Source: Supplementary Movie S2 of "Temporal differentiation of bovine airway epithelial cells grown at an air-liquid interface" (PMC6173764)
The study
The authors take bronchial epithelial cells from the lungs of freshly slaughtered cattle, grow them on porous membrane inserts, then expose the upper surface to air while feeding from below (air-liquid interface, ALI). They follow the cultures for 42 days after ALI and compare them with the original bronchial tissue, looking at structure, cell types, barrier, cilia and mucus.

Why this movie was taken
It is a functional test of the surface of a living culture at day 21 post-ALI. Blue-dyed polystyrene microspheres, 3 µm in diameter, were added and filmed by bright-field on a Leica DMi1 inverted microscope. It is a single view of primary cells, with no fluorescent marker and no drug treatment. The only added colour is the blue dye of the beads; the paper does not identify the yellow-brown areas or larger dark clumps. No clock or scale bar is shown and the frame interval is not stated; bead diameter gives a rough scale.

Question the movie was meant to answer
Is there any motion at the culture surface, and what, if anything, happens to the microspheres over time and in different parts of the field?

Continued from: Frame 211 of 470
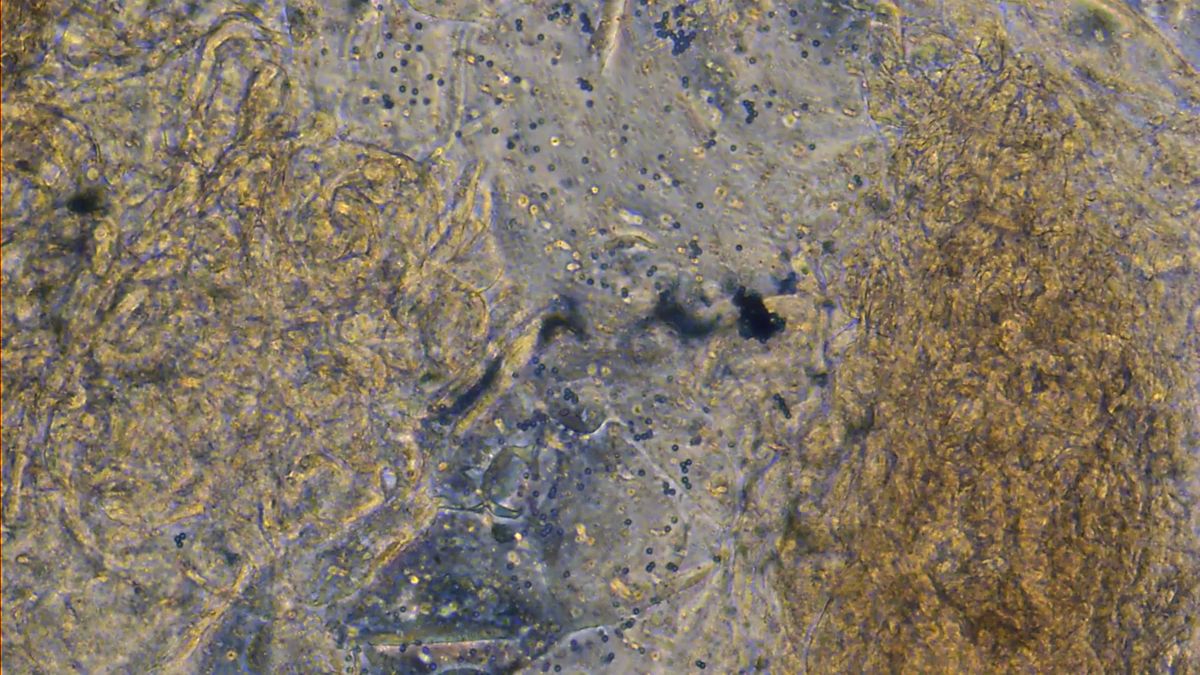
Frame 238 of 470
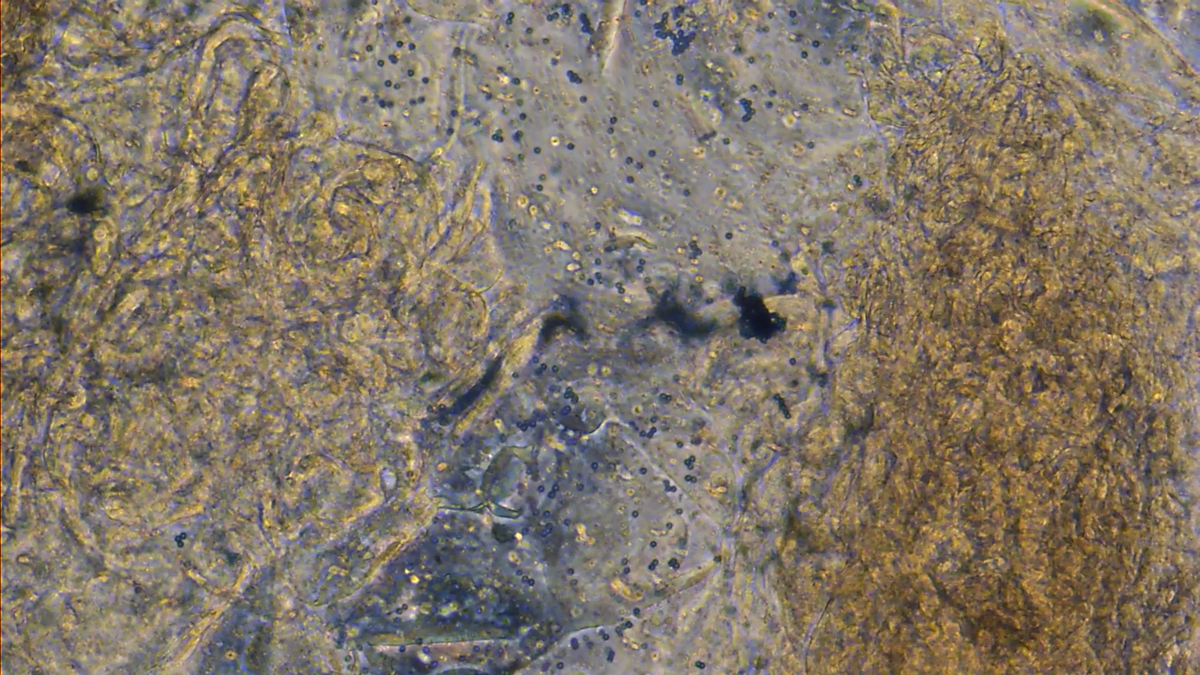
The flow keeps slowing as it spreads. A bead that rounded the right flank of the sharpest clump now rises into the zone above, losing speed as it goes, while others drift slowly out between the two clumps. Farther along, the compact cluster and loose singles cover roughly two bead diameters toward the left-hand folds. Fast in the narrow part and slow where the stream fans out is what conservation of fluid would require.

The larger group moves the same way by less than half a diameter, perhaps as the aggregate drags on mucus or cells. Loose beads advance faster than this neighbour, so the carrying layer must yield or slip around it. That argues against one stiff mucus raft and favours fluid or weak mucus.

Below the clumps, mobile beads creep about one diameter toward the narrow stream. The clumps, the chain and the epithelium hold still. Ciliary drive at the focus is plausible, but a passive current through a gap could look the same.

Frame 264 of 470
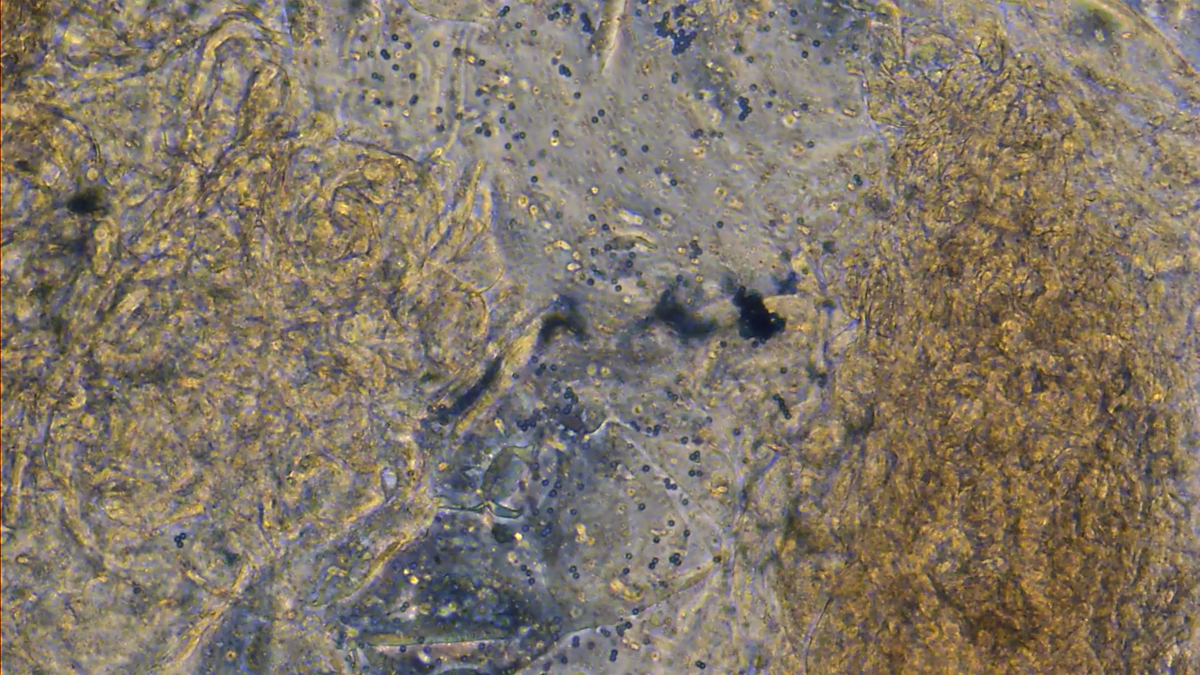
The stream now delivers a bound pair to the sharpest clump. The pair comes up from below, turning as it goes, and reaches the clump's lower right flank, while a single just ahead of it swings left beneath the clump. Beads on neighbouring paths are thus sent to opposite sides, so the flow divides close to the clump's lower right edge.

Above, the compact cluster advances about one and a half bead diameters toward the left-hand folds and loose singles about two. The larger group creeps by up to about half a diameter or slightly more, which fits an aggregate dragging on mucus or cells.

The small group just above the clumps, the chain beside the right-hand thick region and the clumps stay held, so the drag there is probably too weak to overcome their attachment, even close to the fastest flow. The steady pace fits ciliary propulsion, but a sustained passive current could do the same, and no ciliary beating is resolved to separate them.

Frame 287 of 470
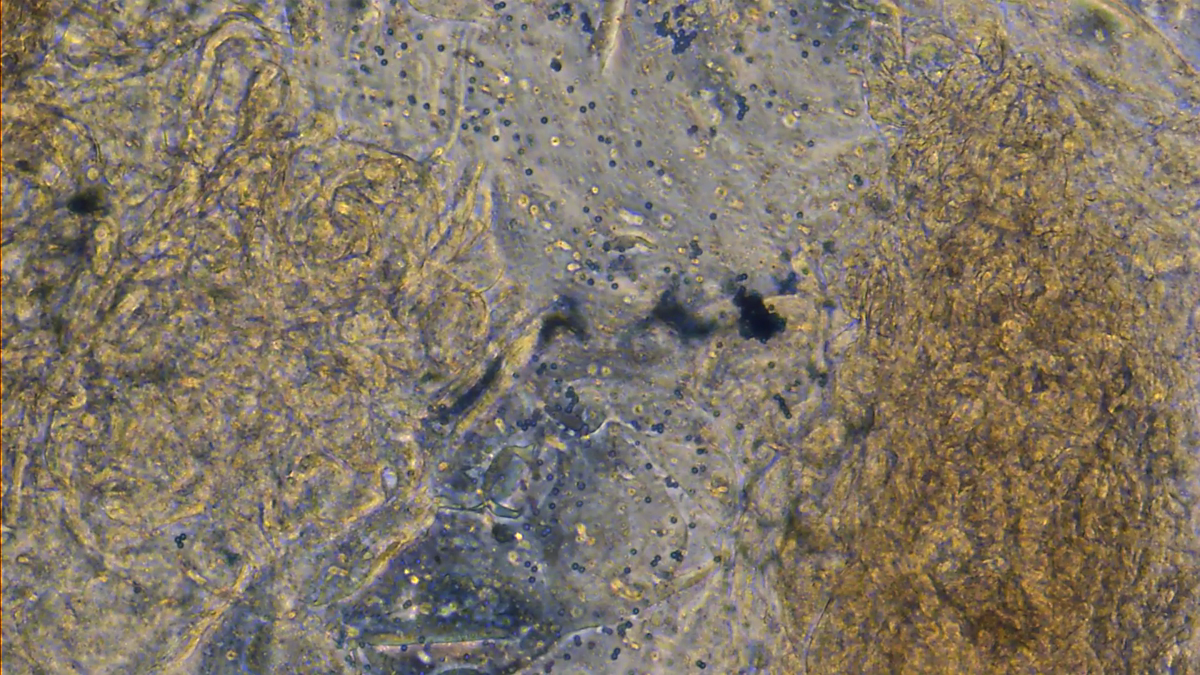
The bound pair that reached the sharpest clump is now carried around it. It slides up the right flank, becomes distinct at the upper edge, and then pulls clear toward the zone above. This is passage, not loosening of the clump: the pair came from below, and the clump's body keeps its outline. The drag is therefore strong enough to sweep beads closely past a sticky-looking aggregate without either capturing them or dislodging its load.

Other beads follow from below, some turning left beneath the clump. Farther above, loose singles shift about two bead diameters toward the left-hand folds, while the larger group creeps by about a third of a diameter.

Below the clumps, mobile beads approach by about one diameter, and the chain stays fixed. Ciliary drive near the clump would explain the continued throughput, though a sustained passive current remains possible.

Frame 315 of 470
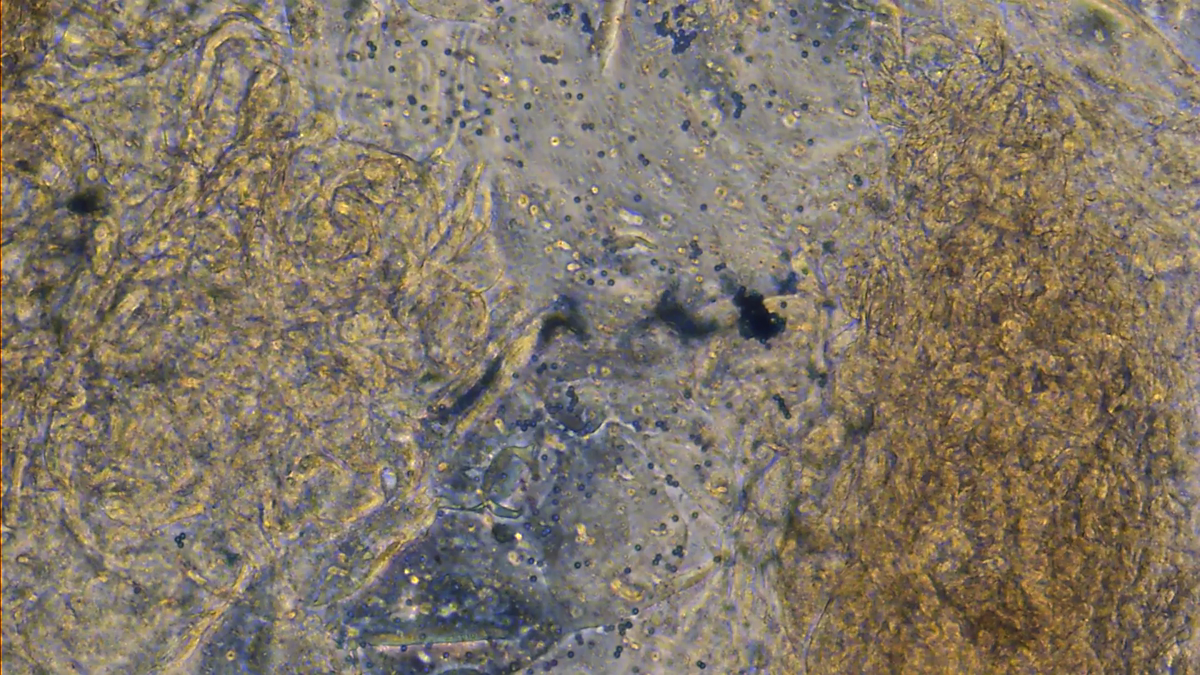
The pair that passed the sharpest clump has left its upper edge and moves off into the zone above, more slowly than it rounded the flank. More beads follow: two come up together to the lower right of the clump, where at least one goes round the right flank, and others slide left beneath it. The clump itself keeps essentially the same outline, so these beads are passing through rather than being released. Its own beads are probably bound to one another, to mucus or to cells strongly enough to resist the drag.

Loose beads farther above travel about two bead diameters toward the left-hand folds. The larger group moves by about half a diameter, and the small group just above the clumps stays put. Below, mobile beads creep about one diameter toward the narrow stream.

The surface is in a nearly steady state of transport beside persistent trapping. Ciliary propulsion or a passive current could still explain it.

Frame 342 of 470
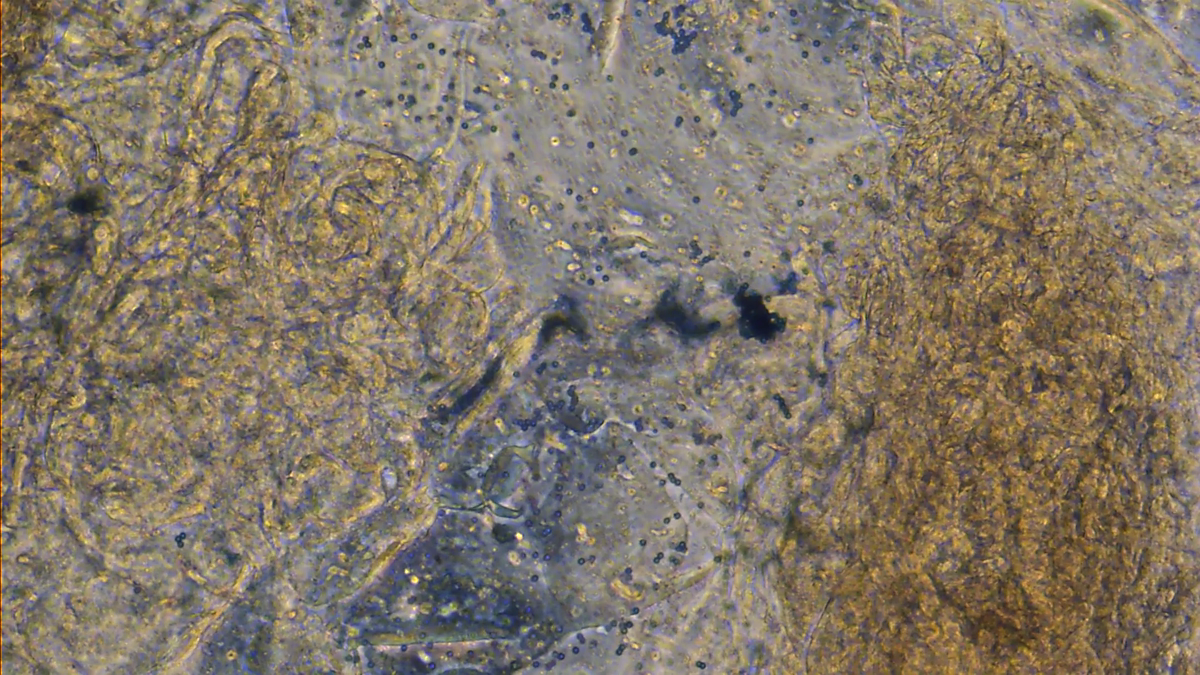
Beads continue to stream around the sharpest clump. One that rounded the right flank moves away above, others follow the flank to the clump's upper edge, and several slide left beneath it. Loose singles above shift about two bead diameters toward the left-hand folds, while the larger group creeps by about a third of a diameter and the small group just above the clumps holds its place.

This route helps explain the bead pattern above the clumps. Fresh beads enter there only through the narrow stream beside the sharpest clump and then spread toward the folds, so the corner beside the right-hand thick region receives few. Uneven settling when the beads were added could also contribute.

The clump and the chain stay put, so adhesion or mucus binding probably still resists the drag, while mobile beads below move about one diameter toward the clump. Ciliary propulsion remains plausible, but a sustained passive current is not excluded.

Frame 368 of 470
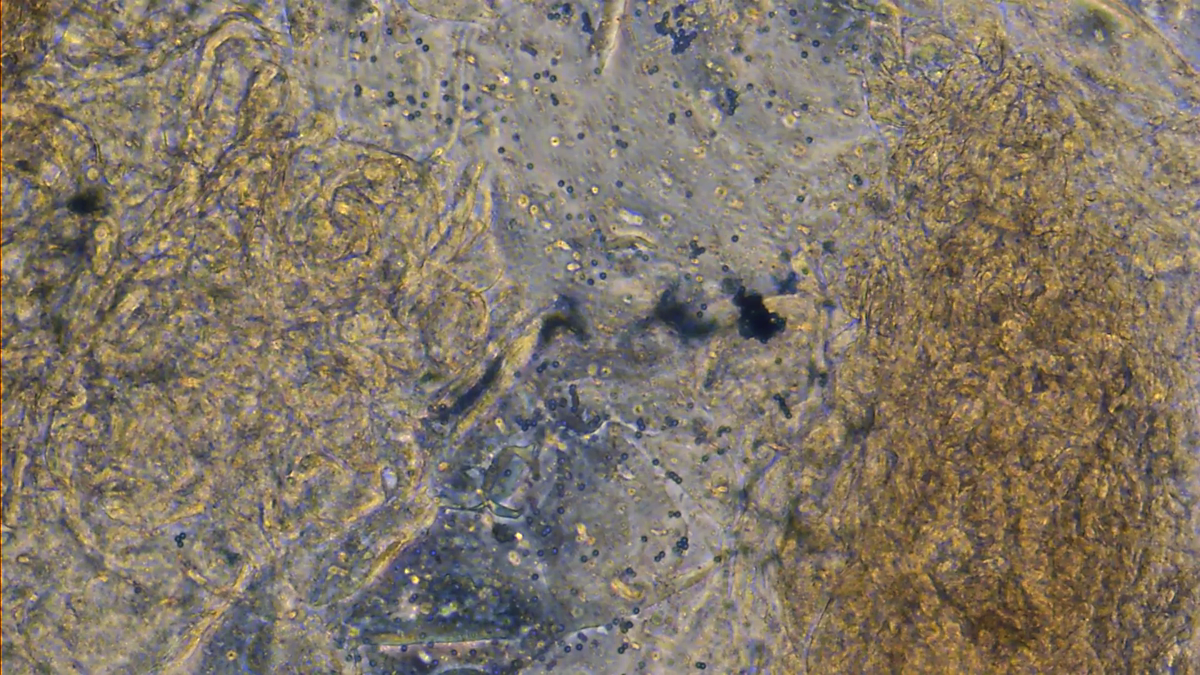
The flow carries more beads past the sharpest clump. Singles appear at its upper edge and then leave it for the zone above, as the earlier pair did, so they are beads that have come round the clump rather than a loosened fringe. Between the two clumps, a pair drifts slowly toward the left-hand folds. Farther on, loose beads advance just under two bead diameters.

A small string of beads arriving from the clump side meets the small held group just above it and now overlaps its upstream edge. The string could be caught there, or could slip past. Held and mobile beads are therefore in contact, which makes this a direct test of how strongly the held ones are attached.

The clump's body and the held group's core keep their places. Below, mobile beads creep about one diameter toward the clump. Transport and trapping persist together, and ciliary drive cannot yet be separated from a passive current.

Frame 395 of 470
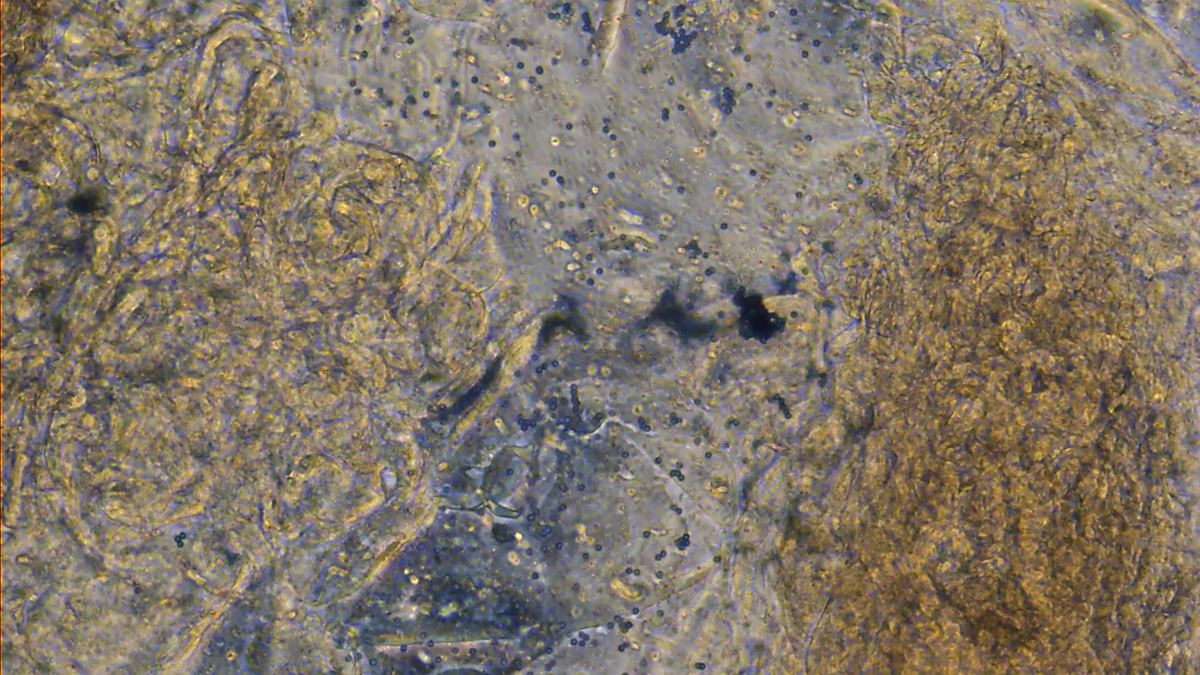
The upper edge of the sharpest clump loses its distinct beads because they are carried off into the zone above, where two of them draw together as they drift. Behind them, one bead swings along the right side of the clump and another slides left beneath it into the gap beside the blurred clump. Such one-way passages account for the changing fringe without any back-and-forth tugging.

The string of beads that met the small held group can no longer be told apart from it, and a bulge now shows on the group's downstream side. Beads may be slipping along or over the group, but overlap hides the individual beads.

Loose singles farther above advance about two bead diameters, while the larger group creeps by about a third of a diameter. The clump's body, the chain and the epithelium hold still. Slow supply from below, fast passage and slow spreading continue, with ciliary drive likely but not resolved.

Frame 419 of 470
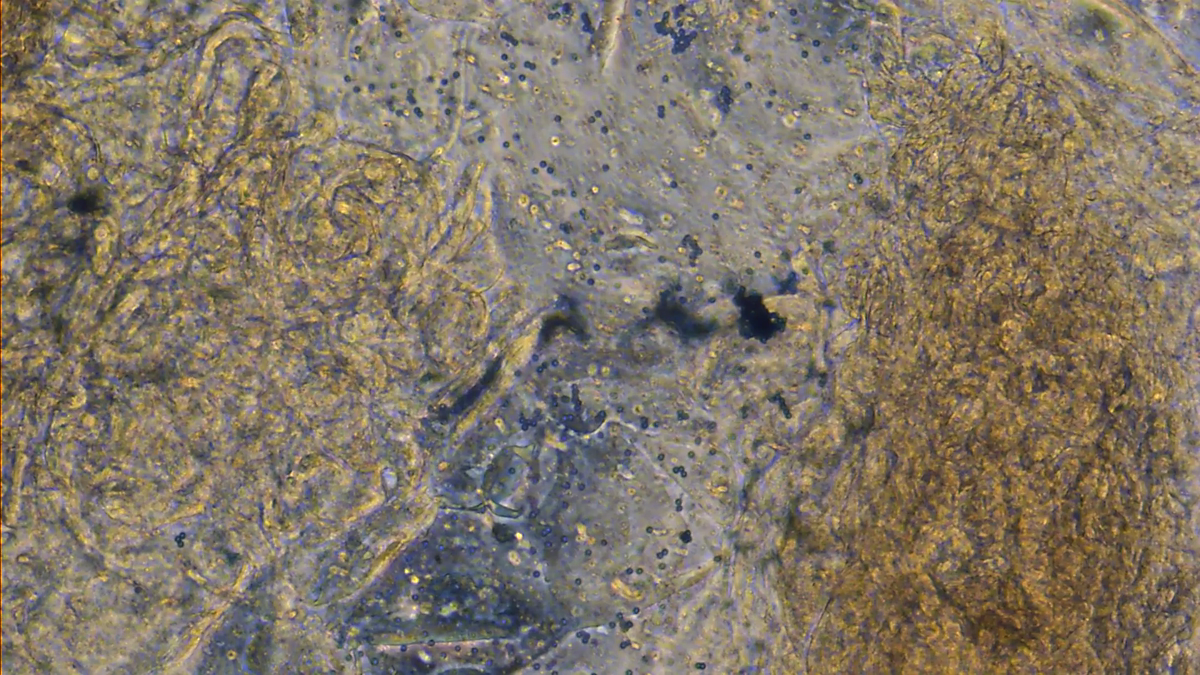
The stream still passes beads around the sharpest clump: one rises along the right side and slows above it, and a second rounds the right flank soon after. Loose beads farther on shift about two bead diameters toward the left-hand folds.

At the small held group just above the clumps, two or three beads now form a tail on its downstream side. They probably belong to the string that reached its upstream side earlier, having slid along or over it, while the group's core has not moved. A pair behind them turns as it approaches the same group. Mobile beads can therefore touch held beads and keep going, so the held ones are probably fixed by their own contact with cells or mucus rather than by a generally sticky layer of fluid.

The clump and the chain stay put, and mobile beads below creep slightly less than one diameter toward the clump. The flow may still be driven by cilia or by a passive current.

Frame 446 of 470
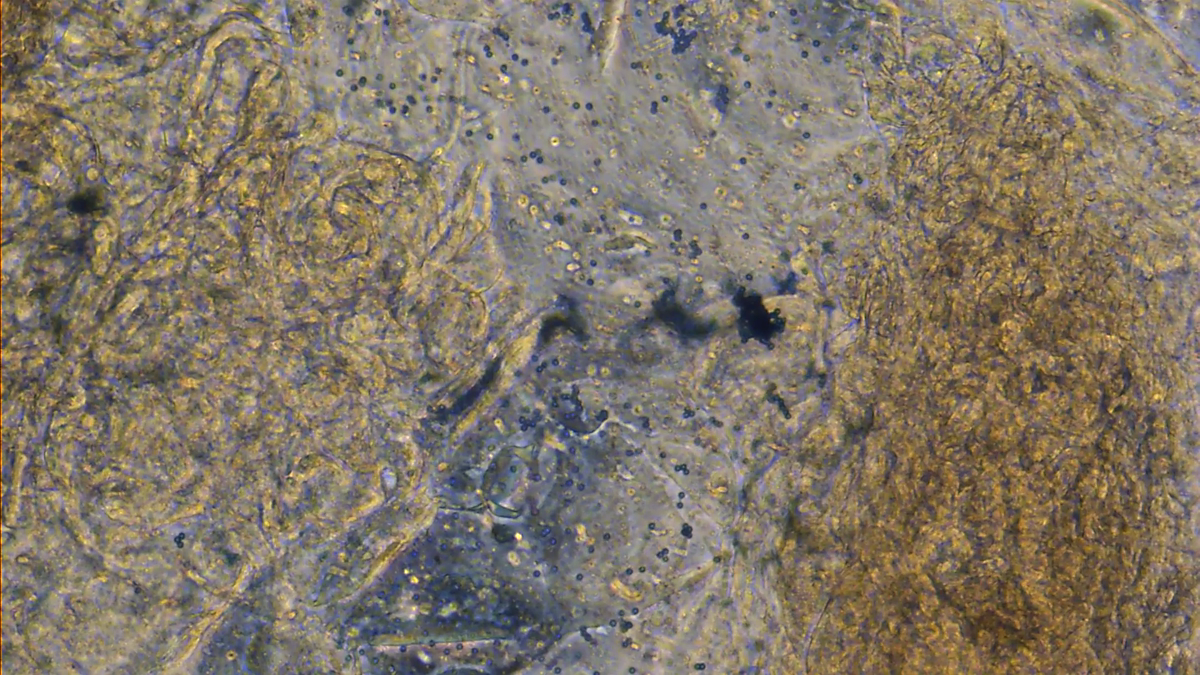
The small held group just above the clumps lets passing beads go. Its downstream tail separates, draws into a compact packet and drifts toward the left-hand folds, while the core stays in place with the shape it had before the string arrived. This is most simply mobile beads completing their passage, rather than flow peeling the group apart, although overlap hid the individual beads.

The sharpest clump does the opposite: a bead coming from below lodges on its right-hand lobe and stays there to the end of the interval. Others still pass, one rounding the flank to above the clump. Contact with an aggregate can thus end in capture or in escape, perhaps depending on how closely a bead passes and how sticky its mucus or bead surface is.

Loose beads farther above move about two bead diameters, and mobile beads below about one. Cilia near the clump remain the likely drive, but a passive current is not excluded.

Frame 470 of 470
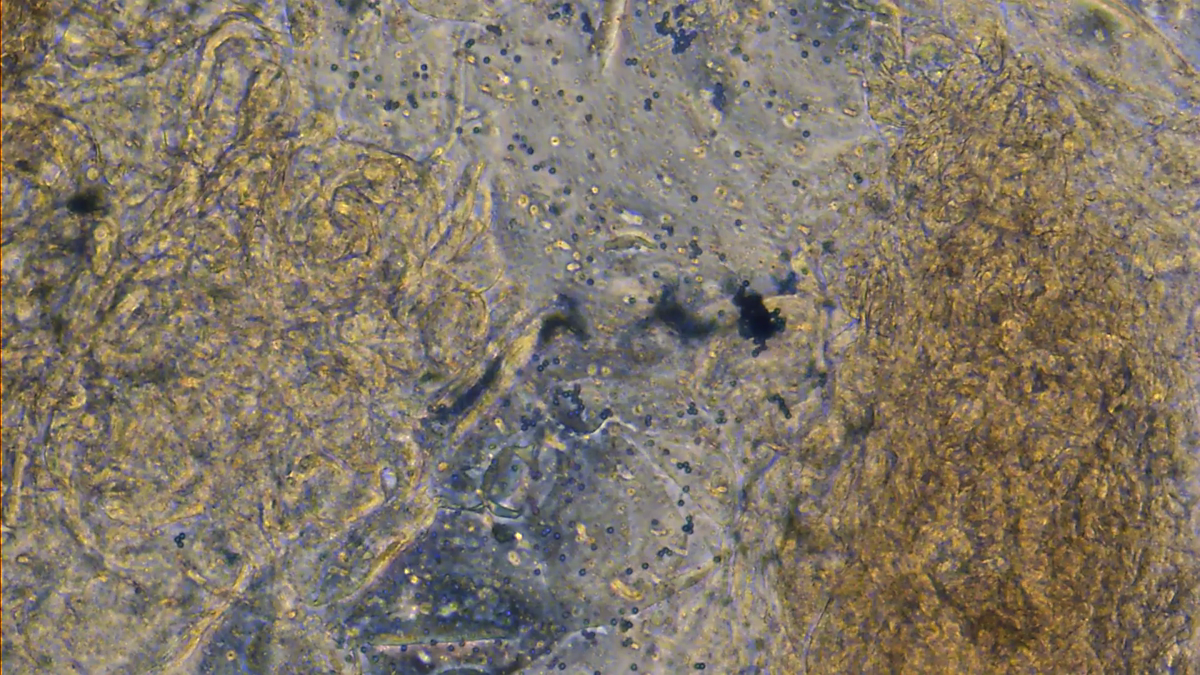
The surface ends as it began, with beads drawn toward the sharpest clump from below and spread toward the left-hand folds above. A group of about three beads travels up from below and reaches the clump's lower margin in the final frames, turning as it comes. A single rounds the clump to its upper edge, and the bead that lodged on the right-hand lobe is still there. The clump looks more ragged because beads are arriving, passing and sometimes sticking, not because it is breaking up.

Below it, near the right-hand folds, a compact group rearranges into a more elongated one, and two beads ahead of it keep moving apart. Flow that speeds up toward the clump would stretch groups in this way.

The movie therefore shows continuous, directed transport through a narrow stream, alongside persistent trapping. This fits a day-21 epithelium with ciliary drive that is local rather than uniform. Without resolved cilia or a no-beating control, a passive current remains possible.

